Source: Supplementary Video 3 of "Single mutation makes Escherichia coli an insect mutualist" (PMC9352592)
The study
The authors pass Escherichia coli from generation to generation through the gut symbiotic organ of the stinkbug Plautia stali, to ask how a free-living bacterium changes during experimental evolution with a host. Evolving lines start from a hypermutating strain.

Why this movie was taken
It is part of the comparison of bacterial traits outside the insect. Five labelled panels, left to right: BW25113 (wild type); ΔintS (control, phage integrase gene disrupted); ΔmutS (control, DNA mismatch repair gene also disrupted, hypermutating); CmL05G13 (line selected on host colour, generation 13); GmL07G12 (line selected on host growth, generation 12). The word "improved" on the last two labels refers to the host insects, not to anything measured here. Cells were grown in lysogeny broth with shaking at 25 °C to about OD600 2.0 and viewed by phase contrast, with no fluorescent marker. Recording was at 30 frames per second; the playback rate of this file is not stated and no clock is printed. Scale bar 10 µm.

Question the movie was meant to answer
How do the cells of each strain move in liquid, and do the strains differ?

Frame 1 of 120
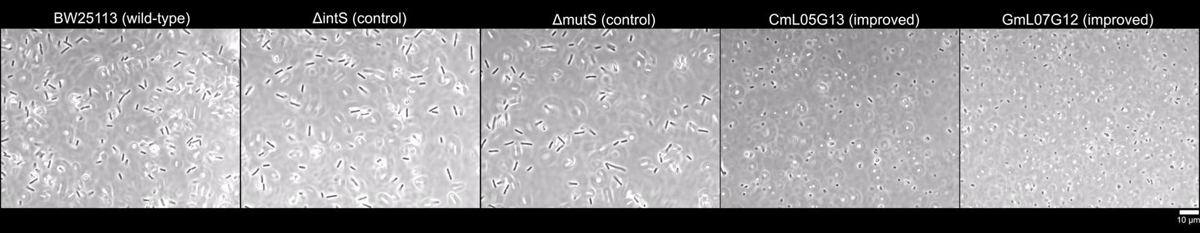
Five strains of free-living E. coli are suspended in broth, and the experiment asks whether adapting to a stinkbug's gut organ has changed how they move. In E. coli generally, rotary motors driven by proton flow turn several helical flagella. When the flagella bundle, the cell runs; when motors reverse, it tumbles and reorients. Building this machinery is costly, and the regulator FlhDC switches it on according to nutrients and growth state, so selection in a host could plausibly alter it. A cell without working flagella would only jiggle by Brownian motion and drift with the fluid.

A single frame cannot show swimming, but it already shows a difference in cell form. The wild type, ΔintS and ΔmutS are populated by rods a few micrometres long; some in the wild-type close-up lie end to end or look pinched, which could mean late division or simply two neighbours touching. They point in all directions, and many appear as bright, ringed images because they sit above or below focus, so they occupy a layer of liquid. Both evolved lines instead contain small, short, almost dot-like cells, mostly under 2 µm long. ΔmutS keeps normal rods, so loss of mismatch repair alone does not explain this; later mutations probably do. Upright rods could mimic dots, but hardly across whole fields.

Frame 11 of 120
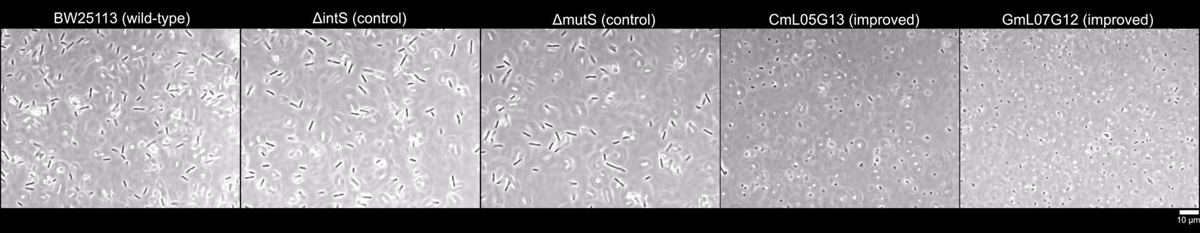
The wild-type cells are swimming as soon as the record moves. One rod leaves a cluster of touching rods and travels about 8 µm along its own axis, rocking from side to side, and another covers about 10 µm, while many neighbours stay put and only pivot. The first three frames repeat one image, so at real-time playback these moves take about 0.3 s, or roughly 27 and 34 µm/s. Brownian motion should shift a rod this size by less than a micrometre in that time, so flagella are probably pushing. About a third of the wild-type rods that stay in focus move faster than 10 µm/s. The pivoting rods may be tumbling, bumped or stuck to the glass.

ΔintS and ΔmutS swim too. A ΔintS rod runs about 8 µm in a straight line, and roughly a third of the ΔintS rods and half of the ΔmutS rods that can be followed exceed 10 µm/s. In CmL05G13 and GmL07G12, none of the 40 to 50 small cells followed in each shifts by much more than 1 µm. The interval is too short to call either line non-motile.

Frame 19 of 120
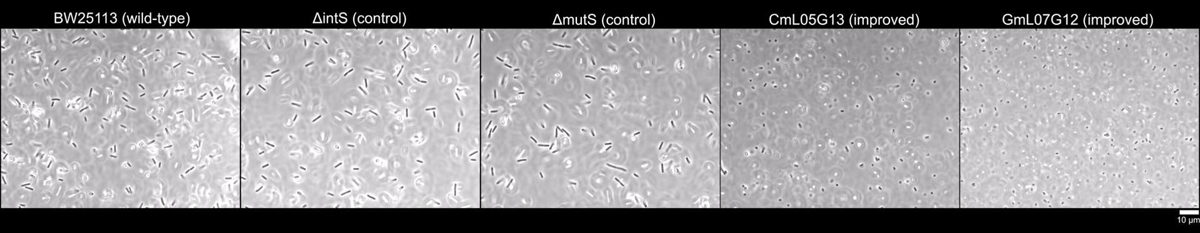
The wild-type runner that left the bright cluster keeps going, which makes it a true swimmer rather than a cell that was nudged. It travels lengthwise on the same straight course for about 7 µm more while its immediate neighbours hold position. Bulk flow would have carried them too. At real-time playback this is 25 to 28 µm/s, close to the roughly 30 µm/s given for a healthy E. coli cell (PMC3917375), so a flagellar bundle is probably pushing it. The body's tilt flicks back and forth by 10 to 20° almost every frame, as expected when the cell counter-rotates against its bundle. A second rod advances about 4 µm and curves into a new heading.

Other wild-type rods turn without travelling. One goes from tilted to nearly end-on and back into the plane at the same spot, perhaps held to the glass by one end or a flagellum.

ΔintS and ΔmutS rods also run, the fastest ΔintS rods covering 7 to 8 µm on different headings, so neither deletion abolishes swimming. No followed CmL05G13 or GmL07G12 cell moves beyond about 1.5 µm, which strengthens the case for lost or weakened swimming, though the record is still short.

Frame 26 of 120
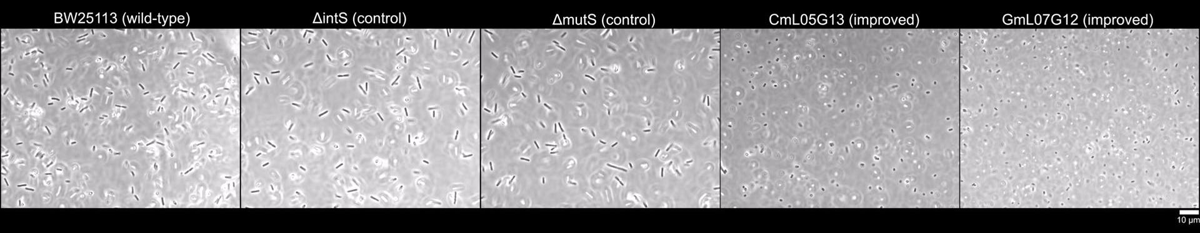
The wild-type swimmers keep running, and at least four rods travel separate paths while stationary neighbours rule out a shared current. The long rod from the cluster goes on along its course by nearly 4 µm, still rocking. A nearly level rod crosses at about a right angle to it, covering 5 µm, a third moves off in another direction, and a short one heads toward the cluster, turning from tilted to level and gaining about 3 µm. At real-time playback these speeds are roughly 13 to 22 µm/s, plausible for flagellar runs. The long rod is slower than before, so its thrust varies during a run.

A compact wild-type clump also opens out. Two rods line up end to end and bend at their junction, so they may be loosely attached or incompletely separated daughters. Beside the cluster, a short rod pivots through more than a right angle with little travel, as a weak, tethered or tumbling cell might.

ΔintS and ΔmutS rods run as well, up to about 7 µm at 30 µm/s. Cells followed in both evolved lines, GmL07G12 included, move less than 2 µm and make no directed run.

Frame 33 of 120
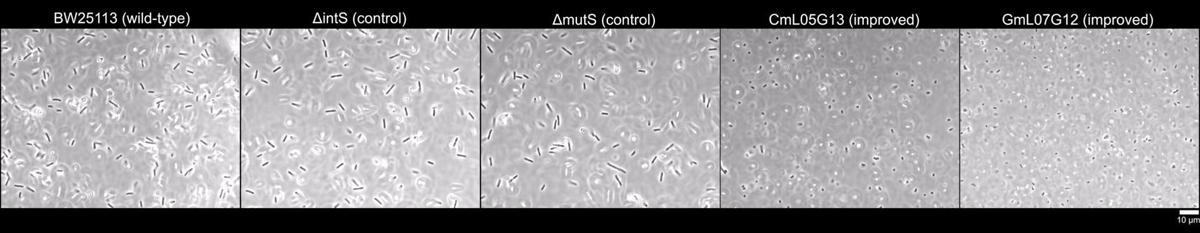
The wild-type cells now show two uses of motor torque, runs and spinning in place. One rod leaves the edge of a cluster and covers about 6 µm, while the long runner in the open advances about 3.5 µm more along its straight path, tilting one way and back as it goes. At real-time playback these are about 25 and 15 µm/s. The repeated tilt fits a body rolling against its flagellar bundle.

Beside the cluster, the short rod that pivoted before turns steadily through about half a circle, roughly 2 turns per second, while its centre moves little more than 1 µm. Brownian rotation should manage only tens of degrees in a quarter of a second, so a motor probably drives this turn, perhaps through a flagellum or pole caught on the glass. This favours active pivoting over passive jiggling for some of the earlier stay-put rods.

ΔintS and ΔmutS rods keep swimming, with runs of about 7 µm in several directions. CmL05G13 and GmL07G12 cells shift by about 1 µm at most and show no run. Spinning in place would be hard to see in such short cells.

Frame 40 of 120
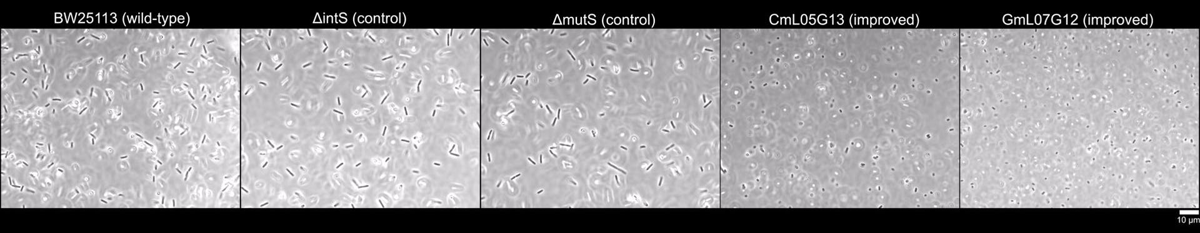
The wild-type cells keep running and turning, and one spinning rod now reverses. The rod beside the cluster completes its turn one way, then swings back through nearly half a circle in about 0.2 s of real-time playback, more than 2 turns per second, with its centre nearly fixed. A caught flagellum whose motor has switched direction would do this; Brownian rotation would give about 20°. In E. coli generally, phosphorylated CheY favours clockwise motor rotation and so causes such switching (PMC5115386). In the open, another rod also turns steadily one way through nearly half a circle around a fixed centre.

Three rods run meanwhile. One crosses above the clusters by about 7 µm at nearly 30 µm/s, a second leaves the cluster edge by nearly 6 µm, and the long runner adds more than 5 µm to its straight course at about 23 µm/s, still rocking. A further rod leaves focus within a few frames, perhaps by swimming out of it.

ΔintS and ΔmutS rods run by 5 to 6 µm. CmL05G13 and GmL07G12 cells stay within about 1 µm of their places, with no run.

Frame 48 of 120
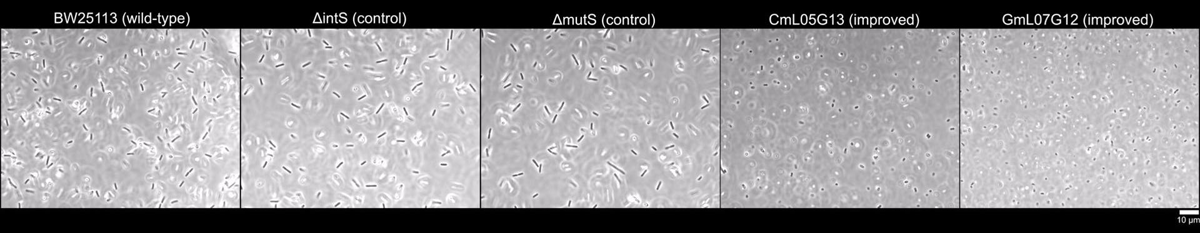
The wild-type long runner is still on its straight course. Below the open field it travels lengthwise about 7 µm more, past unmoving neighbours, and draws up beside a stationary rod. At real-time playback this is about 27 µm/s. It tilts from side to side on the way, again as expected of a body counter-rotating against its flagellar bundle. A run this long without a turn means the bundle has stayed together, with no tumble, for about a second and a half.

A short rod in the open reverses its turning. It swings about 60° one way, then back through more than 100° around a nearly fixed centre. Brownian rotation should not manage this in about a sixth of a second, so a caught flagellum may be turning it, with its motor switching direction, although uneven pushing by several flagella could look the same. The spinner beside the cluster reverses again as well.

The nearby V-shaped pair lines up end to end, then parts, so it was probably a chance encounter.

ΔintS and ΔmutS rods run by 5 to 7 µm, and the evolved lines' cells shift by about 1 µm with no run.

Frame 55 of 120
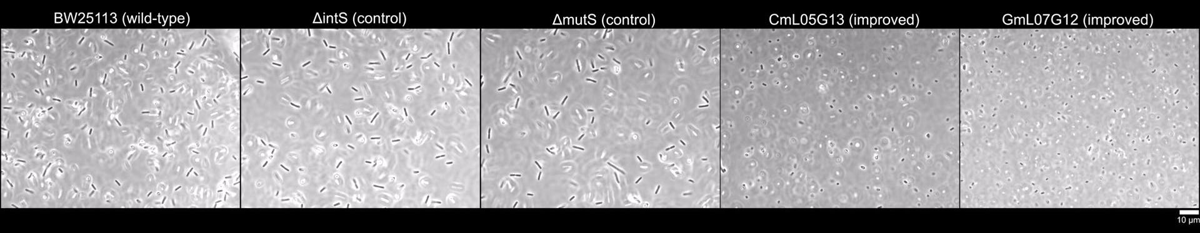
The wild-type cells keep both behaviours going, with some swimming and others turning on the spot. One rod runs along its own long axis for about 6 µm and draws up beside a short cell, which turns until the two lie nearly parallel. At real-time playback this is 25 to 30 µm/s, so a flagellar bundle is probably pushing it. It moves toward a cell that barely shifts, which argues against a current. The long runner slides past a stationary rod at a similar speed and ends tip to tip with it, so that "pair" is a passing contact.

In the open, a rod swings from nearly level through upright to the opposite tilt while its centre moves only 1 to 2 µm, too far for Brownian rotation in a quarter of a second. Its image shortens partway, so it probably tips toward end-on, as a cell held by one pole or flagellum might. Another rod reverses its tilt and loses focus, so it may be leaving the plane.

ΔintS and ΔmutS rods run by about 6 µm, roughly half of the ΔmutS rods followed exceeding 10 µm/s. No cell followed in either evolved line moves much beyond 1 µm.

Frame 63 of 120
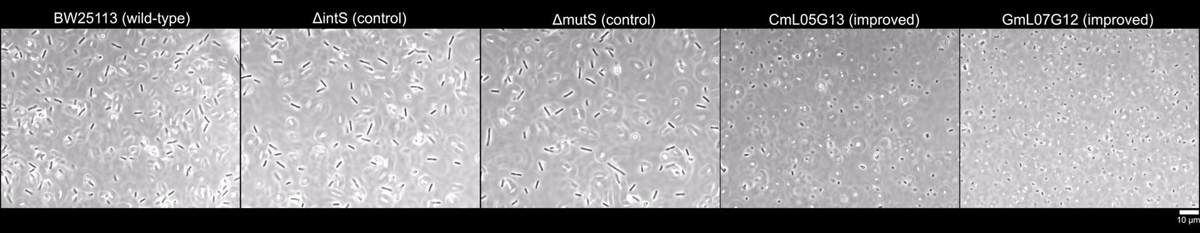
The wild-type cells again show a motor turning a cell in place. Beside the bright cluster, a short rod rotates in one direction through roughly two thirds of a turn while its centre shifts about 1 µm or less. At real-time playback this is 2 to 3 turns per second, too large and steady for Brownian rotation. The rod is probably tethered by a flagellum, so the motor spins the body instead. A haloed cell in the open also tips end-on, returns to the plane and keeps swinging without travelling.

Others swim. One rod advances lengthwise about 6 µm, at more than 20 µm/s, until it meets a slower rod in a V. The tip-to-tip pair separates, its lower rod moving on several micrometres along the long runner's old course while the other stays. The lower rod is therefore probably the runner itself, which touched a stationary cell and swam on.

ΔintS rods make some of the longest runs of the interval, about 8 µm at 30 µm/s, and ΔmutS rods run by about 7 µm. No cell followed in either evolved line moves more than 2 µm, and none makes a run.

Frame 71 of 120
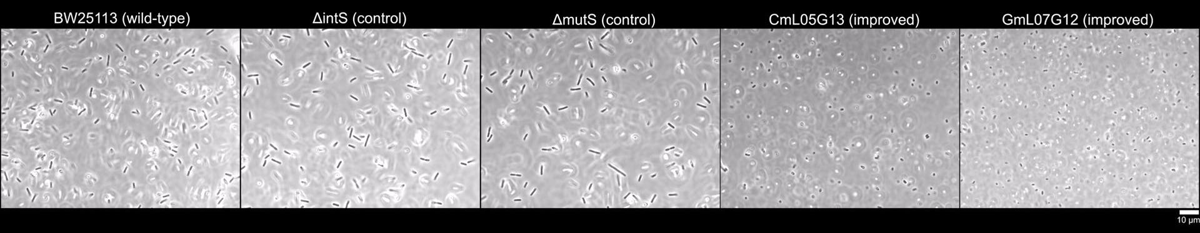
The ΔmutS cells are clearly motile, so loss of DNA mismatch repair alone does not stop swimming. One rod slides steadily along its long axis for about 6 µm past a short neighbour that holds its place, while another advances 4 to 5 µm in a different direction and turns toward level. A short rod leaves a longer one and crosses about 6 µm to another. Opposed paths beside stationary cells rule out a current, and at real-time playback the speeds are roughly 15 to 25 µm/s, like the wild-type runners. A further short rod rocks repeatedly while creeping about 4 µm.

One ΔmutS rod turns one way through slightly more than half a circle around a fixed centre, about 2 turns per second, probably driven by a motor whose flagellum is caught on the glass.

CmL05G13 cells largely keep their arrangement, and neither evolved line shows a clear run. If they have lost swimming, later mutations or altered regulation are likelier causes than the hypermutator deletion itself.

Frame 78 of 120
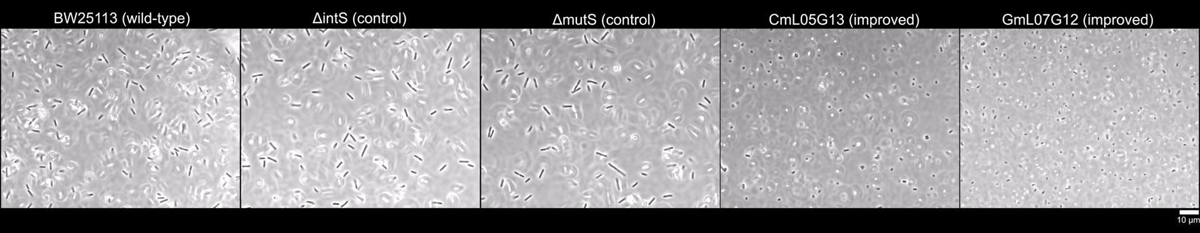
The wild-type cells keep swimming, and contact with a neighbour does not reliably hold them. A rod low in the field runs along its long axis for nearly 6 µm, rocking as it goes, and ends almost tip to tip with a rod that barely shifts. At real-time playback this is about 25 µm/s, in line with earlier runners and with push from a flagellar bundle.

Higher up, a V-shaped pair swings end to end and parts within a few frames. Its lower member swims away by about 5 µm, while the upper one turns past level with much less travel. A third rod advances more slowly, about 3 µm, and meets a cell that has tipped end-on, forming a bent pair. Such "pairs" therefore arise by chance meetings as well as splitting up, so they are poor evidence of division.

ΔintS and ΔmutS rods run just as far: one ΔintS rod covers about 7.5 µm at roughly 30 µm/s while another heads the opposite way by 5 µm. CmL05G13 and GmL07G12 cells move by about 1 µm at most, with no run.

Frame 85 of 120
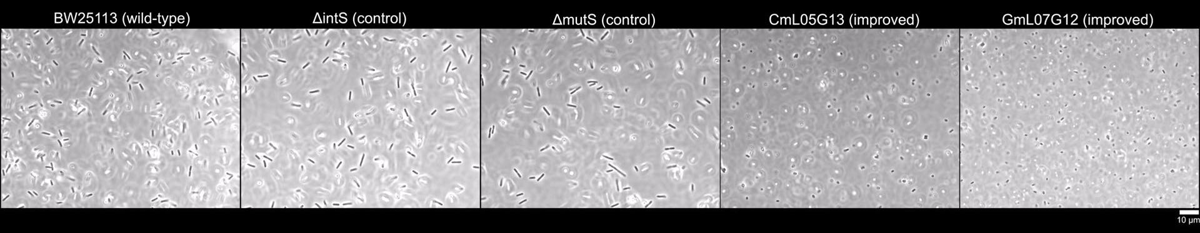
The wild-type cells keep running in several directions at once. A long rod slides along its own axis for 5 to 6 µm past a short cell that holds its place beside it, while a rod near the lower cluster runs about 5 µm on a roughly opposite heading and another crosses a similar distance toward it, nearly level. At real-time playback these make a little over 20 µm/s, so each cell is probably pushed by its own flagellar bundle. Two neighbouring rods do move the same way, but the lower one gains only 3 to 4 µm, so a shared current fits poorly.

Beside that lower rod, a haloed cell stands end-on, tips into the plane and swings to nearly level with little travel. Another short cell tips end-on and begins to return. Both may be held by a pole or flagellum.

ΔintS rods are now among the most active: nearly half of those followed exceed 10 µm/s, and the fastest covers about 8 µm at 35 µm/s. About half of the ΔmutS rods do the same. CmL05G13 and GmL07G12 cells move by about 1 µm at most, with no run.

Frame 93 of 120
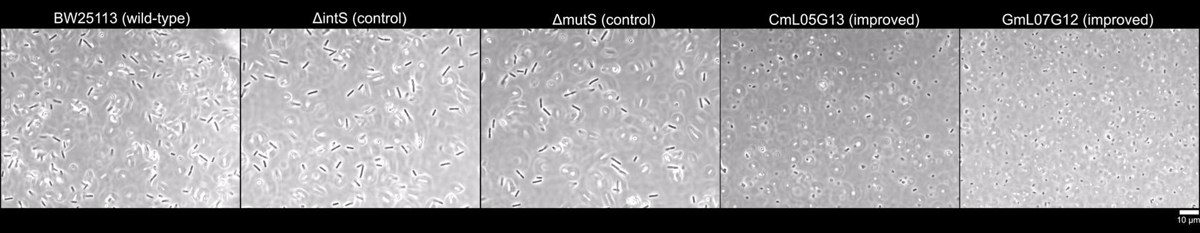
The wild-type cells mix swimming with turning on the spot again. A haloed, nearly level rod runs about 7 µm past a rod that keeps its place, then forms a V with another arriving cell. At real-time playback this is about 25 µm/s, probably driven by a flagellar bundle. Below the open field, two rods move the same way by 5 to 6 µm. A third rod between them mostly turns from level to upright and travels much less, so local flow might help, but a current carrying the whole field fits poorly. The long rod that was sliding along its axis continues by about 7 µm, its course and body bending by 10 to 20° toward that group.

Beside the upper cluster, the short tethered rod finishes tipping back into the plane and turns to upright with about 1 µm of travel.

ΔintS and ΔmutS rods run by about 7 µm, and ΔintS runners take opposed headings. CmL05G13 and GmL07G12 cells move by about 1 µm and make no run.

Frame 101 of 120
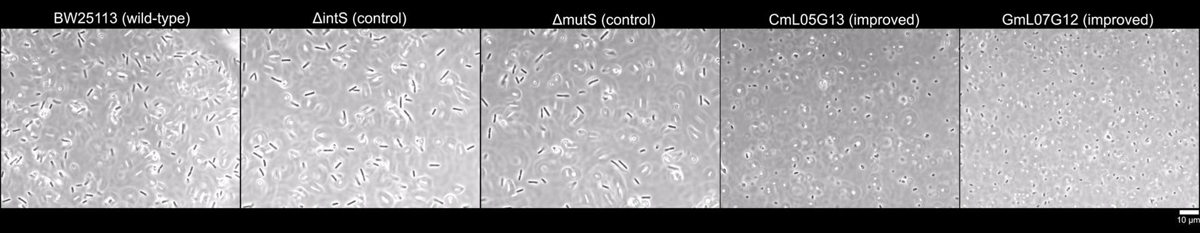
The wild-type cells again show motors both turning bodies in place and pushing them along. Above the open field, a short rod rotates steadily one way through nearly half a circle, from upright through level to steep, while its centre shifts less than 1 µm. At real-time playback this is between 1 and 2 turns per second, probably driven by a flagellum caught on the glass. Beside it, a dot-like cell lengthens into an upright rod, so it was end-on. Near the top, another rod swings toward level and back while moving only about 2 µm; motor switching or uneven pushing could explain the reversal.

Lower down, a rod advances nearly 5 µm, slowing as it nears a bright cell. Two others head off across its path, one covering about 5.5 µm at roughly 20 µm/s while rocking. Their shared heading allows some local flow, but nearby cells hold their places.

CmL05G13 largely keeps its arrangement, and neither evolved line shows a clear run.

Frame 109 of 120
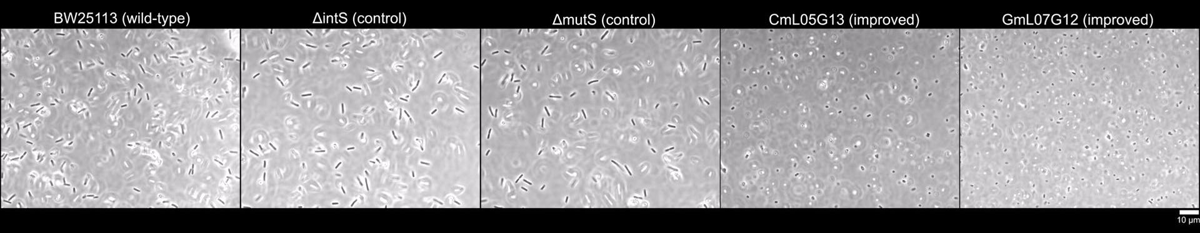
The wild-type cells keep swimming, and one rod appears to have been spinning in place since the previous interval. The short rod above the open field continues in the same sense, from steep through upright to level, by a little over 90° while its centre shifts about 1 µm. At real-time playback that is about one turn per second, slower than before. Brownian rotation would not keep one direction this long, so a caught flagellum probably drives it.

Lower down, a level rod runs about 6 µm past an upright rod that holds its place, at 24 to 27 µm/s, and meets a slower rod coming from another direction. Their differing headings argue against a current. In the open, a haloed cell tips into the plane and swings with little travel, while its neighbour backs away about 3.5 µm, rocking.

ΔintS rods run farther than any wild-type rod here, up to 7 µm and more at 27 to 34 µm/s, and ΔmutS rods run by more than 7 µm. CmL05G13 and GmL07G12 cells move by less than 2 µm and make no run.

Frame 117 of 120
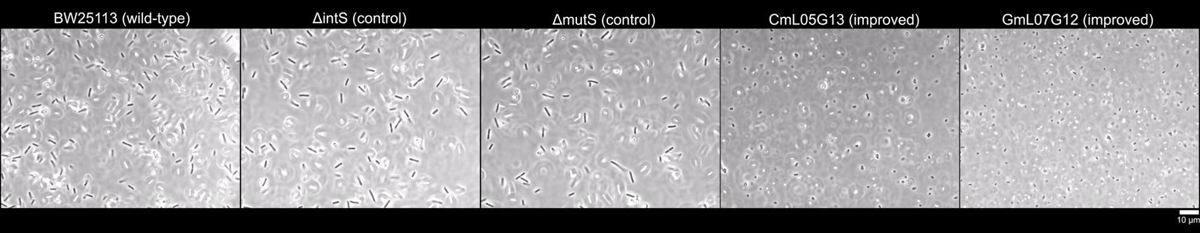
The ΔmutS cells are swimming on independent courses, which confirms that the hypermutator background keeps working flagella. Two short rods lying almost tip to tip separate along nearly opposite headings. One covers about 8 µm, rocking from one tilt to the other, and the other about 6 µm. At real-time playback these are roughly 20 to 30 µm/s, so flagellar bundles probably push both. The faster rod passes a third heading the opposite way, while haloed cells nearby stay put, so no single current explains it.

A dot-like cell advances about 4 µm to a long, bent rod, lengthens as it tips into the plane, and then mostly turns against it. Another short cell leaves a longer rod that loses focus.

ΔintS rods run up to about 8 µm at nearly 30 µm/s, so both deletions leave swimming intact. None of the 40 to 50 cells followed in each evolved line moves beyond 2 µm. Their squared displacement has grown in step with time throughout the record, as in pure diffusion, whereas swimmers' grows faster, so neither line is visibly swimming. GmL07G12 is as clear as CmL05G13. The movie cannot separate missing flagella from idle motors, or show whether lost motility helps the host.

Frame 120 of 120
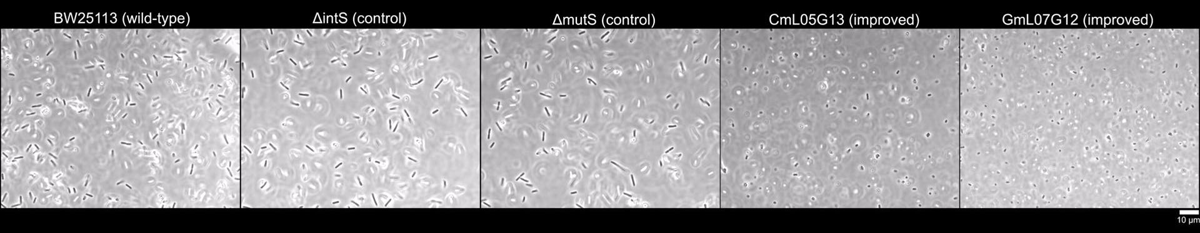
The wild-type cells are still both swimming and turning in place as the record ends. Of two rods lying close together, one slides along its axis for about 2.5 µm and the other shifts about 1 µm in a roughly opposite direction, while an upright rod in the open holds its place. At real-time playback the faster makes about 25 µm/s, so flagellar thrust explains this better than a shared current.

Near the lower cluster, a rod fades from dark to bright while advancing 1 to 2 µm, so it is probably swimming out of the focal plane. Above it, a short rod swings through about 65° in one direction with little travel. Brownian rotation should give only 10 to 15° in a tenth of a second, so a motor probably drives it.

CmL05G13 cells largely keep their places, and neither evolved line shows a clear run, so the contrast in swimming persists to the end.

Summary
Wild-type, ΔintS and ΔmutS E. coli are rods that swim throughout the record. In E. coli generally, proton-driven motors turn flagella that bundle to push the cell. If playback is real time, the record lasts about 4 s. Among rods in focus long enough to follow, about a third of wild type and ΔintS and over 40% of ΔmutS move faster than 10 µm/s, typically 15 to 30 µm/s. Runs outlast single intervals: one wild-type rod goes straight for about 39 µm (frames 2 to 53, 1.7 s), a ΔintS rod covers 42 µm (49 to 106) and a ΔmutS rod 35 µm (2 to 38). Runners wobble about ten times a second or faster, as a body counter-rotating against its bundle should. Mixed headings beside stationary cells rule out a shared current. Other wild-type rods turn in place at about 1 to 3 turns per second, probably tethered by a flagellum, and one reverses direction (frame 34). A ΔmutS rod also turns this way (63 to 71). Both evolved lines are short, nearly dot-like cells that only diffuse.

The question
The strains differ clearly. Wild type, ΔintS and ΔmutS swim at similar speeds, so neither integrase loss nor mismatch-repair loss stops swimming. In CmL05G13 and GmL07G12 no followed cell makes a run: shifts over about 0.27 s are typically 0.5 µm and at most about 2 µm, against up to 10 µm in swimmers. Their squared displacement rises in proportion to time, with a diffusion coefficient near 0.3 µm²/s. That is close to what a passive body this size should show, so playback is probably near real time. GmL07G12 is as clear as CmL05G13. Only cells near focus were followed, so the true fraction of swimmers, and rare swimmers in the evolved lines, remain uncertain. The movie does not show the cause, since missing flagella and idle motors would look alike, or whether motility matters in the host.

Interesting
First, small cell form and absence of visible swimming occur together in both evolved lines. In the paper's growth-chamber movie (Supplementary Video 2) the same lines are also short rods and fill far less of their chambers than the controls, so form, growth and motility all changed. One change in a global regulator could cause all three; CRP, for example, is a known activator of flhDC (PMC9962212). Separate mutations could also explain it. I am confident of the form and the lack of runs, not of the link. Sequencing, then restoring single mutations while measuring size, growth and swimming, would test it.

Second, a tethered wild-type rod beside a cluster turns about 310° one way and then back at a similar rate of about 2 turns per second (frames 21 to 44). That fits one motor switching direction, so the switch seems to work in this strain. My confidence is moderate, since several flagella could be involved. A ΔcheY strain, whose motors should not switch, would test it.

Third, about half of the rods in the swimming strains stay put or creep while neighbours run. This could reflect surface tethering or variable flagellar expression late in growth. The mixture is clear, its cause uncertain. Flagellar staining, a flagellin-promoter reporter and a motor-dead ΔmotA control would separate these.

